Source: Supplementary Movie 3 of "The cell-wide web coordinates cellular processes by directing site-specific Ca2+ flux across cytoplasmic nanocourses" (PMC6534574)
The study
The authors isolate single smooth muscle cells from the pulmonary arteries of adult male rats, image calcium in them by confocal microscopy, and ask how calcium signals are arranged in different parts of the cell.

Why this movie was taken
It is one of a set of close-ups from different regions of an unstimulated cell. This one shows a small perinuclear region of cytoplasm (what the authors call a perinuclear nanocourse) in a freshly isolated, living, differentiated cell. The cell is loaded with Fluo-4, a dye that brightens when calcium rises. The images are deconvolved single confocal sections in pseudocolour: black and blue are low Fluo-4 fluorescence, red and orange are higher, yellow to white is highest, in arbitrary units. The display threshold was set separately for each region, so colours do not give absolute calcium. Single panel; no drug is mentioned for this movie. Recorded at 22 °C, nominally one image every 2 s; 77 frames. No clock or scale bar is visible in the frames supplied; stated resolution is about 230 nm in the image plane.

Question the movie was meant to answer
How is the Fluo-4 signal distributed in this region at rest, and does it change over time?

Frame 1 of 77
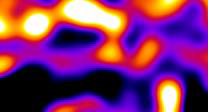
This is a strip of cytoplasm beside the nucleus of a resting pulmonary artery smooth muscle cell. In such cells, the sarcoplasmic reticulum stores calcium: SERCA pumps load it from the cytosol, and ryanodine and IP3 receptors release it. Where reticulum lies close to another membrane, such as the nuclear envelope, a cleft tens to hundreds of nanometres wide can confine released calcium, because pumps and buffers take it up before it spreads. The same ion could then serve contraction, relaxation or gene regulation, depending on where it is released. The experiment asks whether this unstimulated region holds local calcium signals, and whether they persist or fluctuate.

At this moment Fluo-4 is far from uniform. A round focus and a neighbouring elongated one saturate the display, joined by intermediate signal, while the cytoplasm just beneath the elongated focus falls close to the display floor. Another intense, rod-like focus stands apart across a low-signal band. In the close-up, a weaker strip fades into that band, without a sharp boundary. Local release balanced by uptake probably sustains such foci, but uneven dye, including dye trapped in organelles, could look similar. No membranes or channels are labelled, and low signal need not mean absent calcium; changes over time will help separate these explanations.

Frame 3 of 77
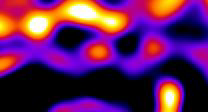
Across roughly 4 s, the cell keeps its main calcium-reporting sites in place, but Fluo-4 signal falls over most of this strip. The saturated cores of the elongated focus and the separate rod shrink. The link between the elongated focus and a smaller one beneath it weakens, leaving the smaller focus as a discrete spot, and a nearby tilted focus loses its lower end. Most of the drop comes in the first 2 s. The far end of the elongated focus then partly rebrightens while the tilted focus keeps dimming.

A field-wide fall could be bleaching or a slight focus shift, but these opposite changes hint that neighbouring sites also vary independently, probably as local release and SERCA uptake shift in balance. In smooth muscle, single calcium sparks last well under a second, so foci surviving three images would need sustained or repeated release, or else dye held in a fixed compartment. One small rebound cannot decide between these.

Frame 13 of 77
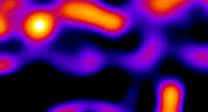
The cell holds its strongest calcium-reporting sites in place for about 20 s, while weaker neighbours lose signal. The small focus beneath the elongated one drops by about a third in a single 2 s step, then fades more slowly into a diffuse patch; since the movie began it has slid along the strip by roughly its own width. The small focus nearer the rod dims, recovers past its earlier level, then falls by about 40% in the last 4 s. Because the whole strip dims by nearly a fifth in the final 2 s, part of that fall is shared. The elongated focus and rod flicker and decline to submaximal levels, whereas the round focus keeps a shrunken saturated core.

Bleaching could explain the shared decline, but not the recoveries or the faint signal that enters the formerly empty pocket beneath the elongated focus. Local release probably waxes and wanes at these sites, with SERCA and buffers limiting spread. A focus that shifts as it dims does not look like one fixed cluster of channels; spreading calcium, membrane movement or focus drift could each displace it. The persistent foci still fit either sustained release or compartmentalised dye.

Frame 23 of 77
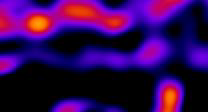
The cell dims across most of this strip for about 12 s, then brightens everywhere at once and falls back. About 18 s into this interval, Fluo-4 rises over roughly four-fifths of the signal-bearing area within 2 s, including the round focus, the rod, the small focus nearer it and the focus at the region's edge. In the next 2 s nearly all of it falls, by about a third on average. A brief rise in release at many sites, cleared by SERCA and buffers, could do this; so could calcium arriving from outside, a focus shift or a detection change. Bleaching cannot.

One event is more local. At the start, the small focus nearer the rod rebrightens strongly within about 4 s, then falls back over the next 6 s while the rod follows part of its course. Release probably restarts there, perhaps at a cluster of ryanodine receptors, before uptake regains the upper hand. The elongated focus narrows into two joined parts, suggesting at least two release sites or dye-filled pockets. The round focus loses its saturated core, so bleaching probably contributes to the slow decline. The diffuse patch thins into a faint band, while the dark band beneath it stays near the display floor.

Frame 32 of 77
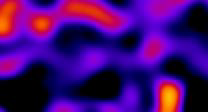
The cell keeps its main calcium-reporting sites in place while weak signal between them comes and goes. In the faint band beneath the elongated focus, Fluo-4 gathers into patches, nearly disappears, then returns within about 4 s as a brighter patch. That return is shared: about 12 to 14 s into the interval most of the strip brightens within 2 s, by nearly a third on average. Small releases may together outpace SERCA and buffering, though a focus or detection change could also lift many sites at once. Faint bridges then cross the dark band below, and a weak focus that has flickered beside the rod strengthens, so the band is now a leaky or changing barrier. At this low signal, noise shaped by deconvolution could also produce patches.

The strong sites vary on top of this shared change. The rod dips while the strip brightens and recovers strongly in the last 2 s, and the elongated focus's two parts merge again, favouring coupled or neighbouring sources over fixed separate pockets. In the same 2 s the focus at the border beyond the round one brightens as the round focus dims. Bleaching cannot explain this, but slight movement could; one image cannot show transfer of calcium between them.

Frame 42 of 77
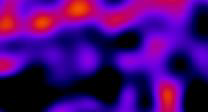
The cell redistributes signal among weaker sites while the whole strip dips and recovers twice. In the first 2 s Fluo-4 falls by about a third on average, recovers over 6 s, then sinks again by 12 s. From that second low, the band of patches beneath the elongated focus fills within about 4 s into a continuous strip reaching the small focus nearer the rod, and breaks up again within 2 s. A faint site on the far side of that focus nearly matches it in brightness, then falls back. Calcium from neighbouring releases probably overlaps briefly before SERCA and buffers separate the sites again, though noise could help join such weak signals.

The elongated focus splits once more; its near part rebrightens while its far part joins a returning patch beyond. The joining I used to favour coupled sources is therefore reversible, and partly independent sites fit as well. The rod loses about a third of its brightness as the round focus also dims, then, 4 s later, about a fifth as the round focus brightens. The first fall looks shared; the second cannot be bleaching or a uniform change, although local membrane movement remains possible. The bridges across the dark band vanish at once and later re-form, so they come and go.

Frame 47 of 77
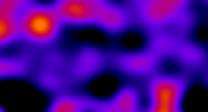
The cell lets weak Fluo-4 signal spread into cytoplasm that had been nearly empty, while its strongest sites stay in place. Signal falls by about 30% across most of the strip within 2 s, but the round focus hardly changes. Over the next 8 s, a faint spot in the dark band strengthens, widens, persists and merges with nearby patches, shrinking the near-floor pockets. Small releases probably add up here faster than SERCA and buffers clear calcium. Bridges across this band can therefore last several seconds, though a focus shift or altered background could also produce such a broad dip and refill.

The strong sites share the main step of this recovery: within 2 s, about three-quarters of the signal-bearing area brightens, including the round focus and the rod. Both then dim and rebrighten in the last 4 s, while the elongated focus ends weaker, so local differences ride on a change common to the strip. The small focus nearer the rod recovers from the dip, then fades as a patch brightens beside it. Calcium may have spread from one to the other, but separate release or membrane movement fits equally well.

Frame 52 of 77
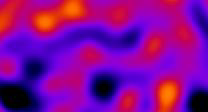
The cell raises Fluo-4 signal at strong and weak sites together, in its largest shared jump so far. Over the first 4 s, weak signal spreads beneath the elongated focus. Within the next 2 s it collapses there and the near-floor pockets expand, yet the rod and the joined round and elongated foci stay bright. After partial recovery, nine-tenths of the signal-bearing strip brightens in a single 2 s step, by nearly half on average, lifting the dark band off the floor while a few dark pockets persist.

Bleaching cannot explain this. Release at many sites may briefly exceed SERCA uptake and buffering, or a calcium rise may arrive from outside the region; sampling every 2 s is too slow to show a wave crossing it. Dim cytoplasm gains about as much as the bright sites, which fits calcium spreading between them, but a focus shift or changed detection could also brighten everything at once. The small focus nearer the rod, weak earlier in this interval, rises with the rest, and the site beside the rod strengthens sharply. The common step is therefore clearer here than separately timed activity.

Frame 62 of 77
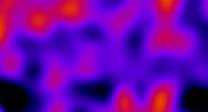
The cell does not sustain its region-wide rise: within 4 s, Fluo-4 falls at strong and weak sites alike and the near-floor pockets widen. A steady calcium increase is therefore unlikely. About 18 s after that rise the strip brightens again, nearly as strongly, over 4 s and across more than three-quarters of its signal-bearing area, and in the final 2 s most of it falls. Brief release at many sites followed by SERCA uptake and buffering fits both, as do momentary focus or detection changes.

Between the rises the sites differ. One of the joined round and elongated foci stays bright through the first drop while its partner fades; a few seconds later their ranking reverses. The rod dims and rebrightens repeatedly, and the site beside it almost disappears before returning strongly with the second rise. The focus at the region's edge, bright when the movie began, dims over about 10 s, then recovers within 6 s to rank among the strongest, and in the last 2 s joins two weaker foci below it, probably through overlapping release.

The round dark pocket persists for about 14 s, then partly fills and flattens, so its boundary can change, though membrane movement could also reshape it. No strong site is steady, which weakens trapped dye as a sole explanation.

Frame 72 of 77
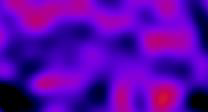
The cell raises signal across the strip twice more and again cannot hold it. The first rise peaks 4 s into this interval, only about 6 s after the previous one; Fluo-4 brightens across most of the strip, an oblique patch joins the low site near the dark pocket, and 2 s later most of this has gone. The second peaks about 14 s after the first, with four-fifths of the strip brightening over 4 s before a partial fall. Such irregular spacing does not suggest a clock. Many sites may release calcium together before SERCA and buffers clear it; focus or detection changes are not excluded, although the edge focus dims early in the first rise as its neighbours brighten.

Between the rises, the low site brightens sharply, dissolves into a weak oblique bridge within 4 s, then re-forms as the second rise brightens the bridge. The bridge follows much of the earlier patch's course, hinting at a favoured path or cluster of release sites. The edge focus loses its link to the foci below, which fade and later rebuild as a joined patch. The rod stays among the strongest despite dimming, while the round and elongated foci end weaker. Bleaching may contribute to their lower level; the dark pocket's return shows that signal remains patchy.

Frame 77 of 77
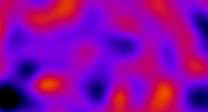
The cell ends the movie with another region-wide rise, about 12 s after the last clear one. Before it, sites rearrange almost image by image: the joined patch below the edge focus breaks up within 2 s, a central focus appears, strengthens and fades, and the low site dissolves into a weak band, then re-forms. The strip as a whole brightens only mildly during this. The rod and its neighbour briefly shift and merge along the region's border before returning, which membrane or focus movement could explain as well as release.

In the final 2 s, Fluo-4 brightens across more than four-fifths of the strip, by about a third on average and most clearly at the low site, the rod and its neighbour, and the round and elongated foci, while small dark pockets persist. Recurrently bright sites probably discharge together faster than SERCA and buffers can clear calcium, though no receptor or reticulum is labelled and a focus or detection change could look alike. The rebound shows that bleaching alone did not set the lower level before it. The strip-wide rises have come at uneven intervals of about 6 to 18 s, so no rhythm is established, and this one's decay is not recorded. The resting signal is therefore patchy and changeable, with favoured sites recurring.

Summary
In arterial smooth muscle, SERCA loads the sarcoplasmic reticulum with calcium and ryanodine and IP3 receptors release it. Where release sites face a narrow cleft, uptake and buffering can keep the signal local. This resting cell began with intense Fluo-4 foci separated by near-floor cytoplasm (0 s). By 44 s most strong foci had dimmed in place, and strip-average signal had fallen by more than half, probably from bleaching plus shifting release and uptake. From about 60 s weak bridges crossed the dark band on and off, and from about 90 s the average climbed back partway, although the strongest foci kept dimming. Strip-wide rises punctuated the movie: a smaller one at 42 s, then larger ones at about 102, 120, 126, 140 and 152 s. Those before the end fell back, at least partly, within 2 to 4 s, and the movie ends on the last. Between them, sites brightened and faded separately. At the end the round focus and rod remained recognisable, but a strong site occupied formerly dark cytoplasm.

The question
The movie answers this partly. It shows clearly that Fluo-4 signal is uneven at rest and changes: frame 1 has discrete foci beside near-floor cytoplasm, frame 23 keeps most of these positions at lower intensity, frame 42 has weak patches between them, and frames 62 and 77 show a more connected pattern with new sites. It also shows that the sites are not fully independent: all parts of the strip tend to rise and fall together between images, with local differences on top. Recoveries and opposite changes at neighbouring sites argue against bleaching alone. It does not establish how much is calcium: dye distribution, focus drift, detection changes, membrane movement and deconvolved noise remain possible. Nor does it identify a release channel, measure cleft width or show that the perinuclear region differs from others. In related work, fluctuations of such hotspots were reduced by SERCA inhibitors and abolished by ryanodine receptor block (PMC7587525), but no such test is in this movie.

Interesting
First, spatial contrast falls to less than half: strong foci end dimmer while the dark band partly fills (frames 1, 23, 77). In the same paper's whole-cell, subplasmalemmal and nuclear movies, dimming instead comes with rising contrast, so ordinary bleaching is an unlikely cause, although those movies are much shorter. Calcium confinement may weaken, but focus drift, dye redistribution or light damage could do this. Ratiometric imaging at varied laser doses, with raw data, would test it.

Second, the strip-wide rises reach nearly half the average signal in 2 s, at uneven intervals of about 6 to 18 s after 102 s, so a rhythm is not supported. The related work calls neighbouring hotspots asynchronous (PMC7587525), and in the whole-cell movie areas of the cell hardly vary together. Shared release or an arriving calcium rise could explain the difference, as could focus or detection changes in this recording. Faster volume imaging with a calcium-insensitive reference dye would separate them; SERCA or receptor block would then test the mechanism.

Third, the round focus and rod persist for 152 s, whereas sparks in an intact artery halve in about 20 ms (PMC3170618), and the low site appears later in formerly dark cytoplasm. Stable release clusters plus recruited ones are plausible, with moderate confidence that the sites recur and low confidence in the mechanism. Organelle and receptor labelling, ryanodine receptor block and calcium chelation could separate release from trapped dye.

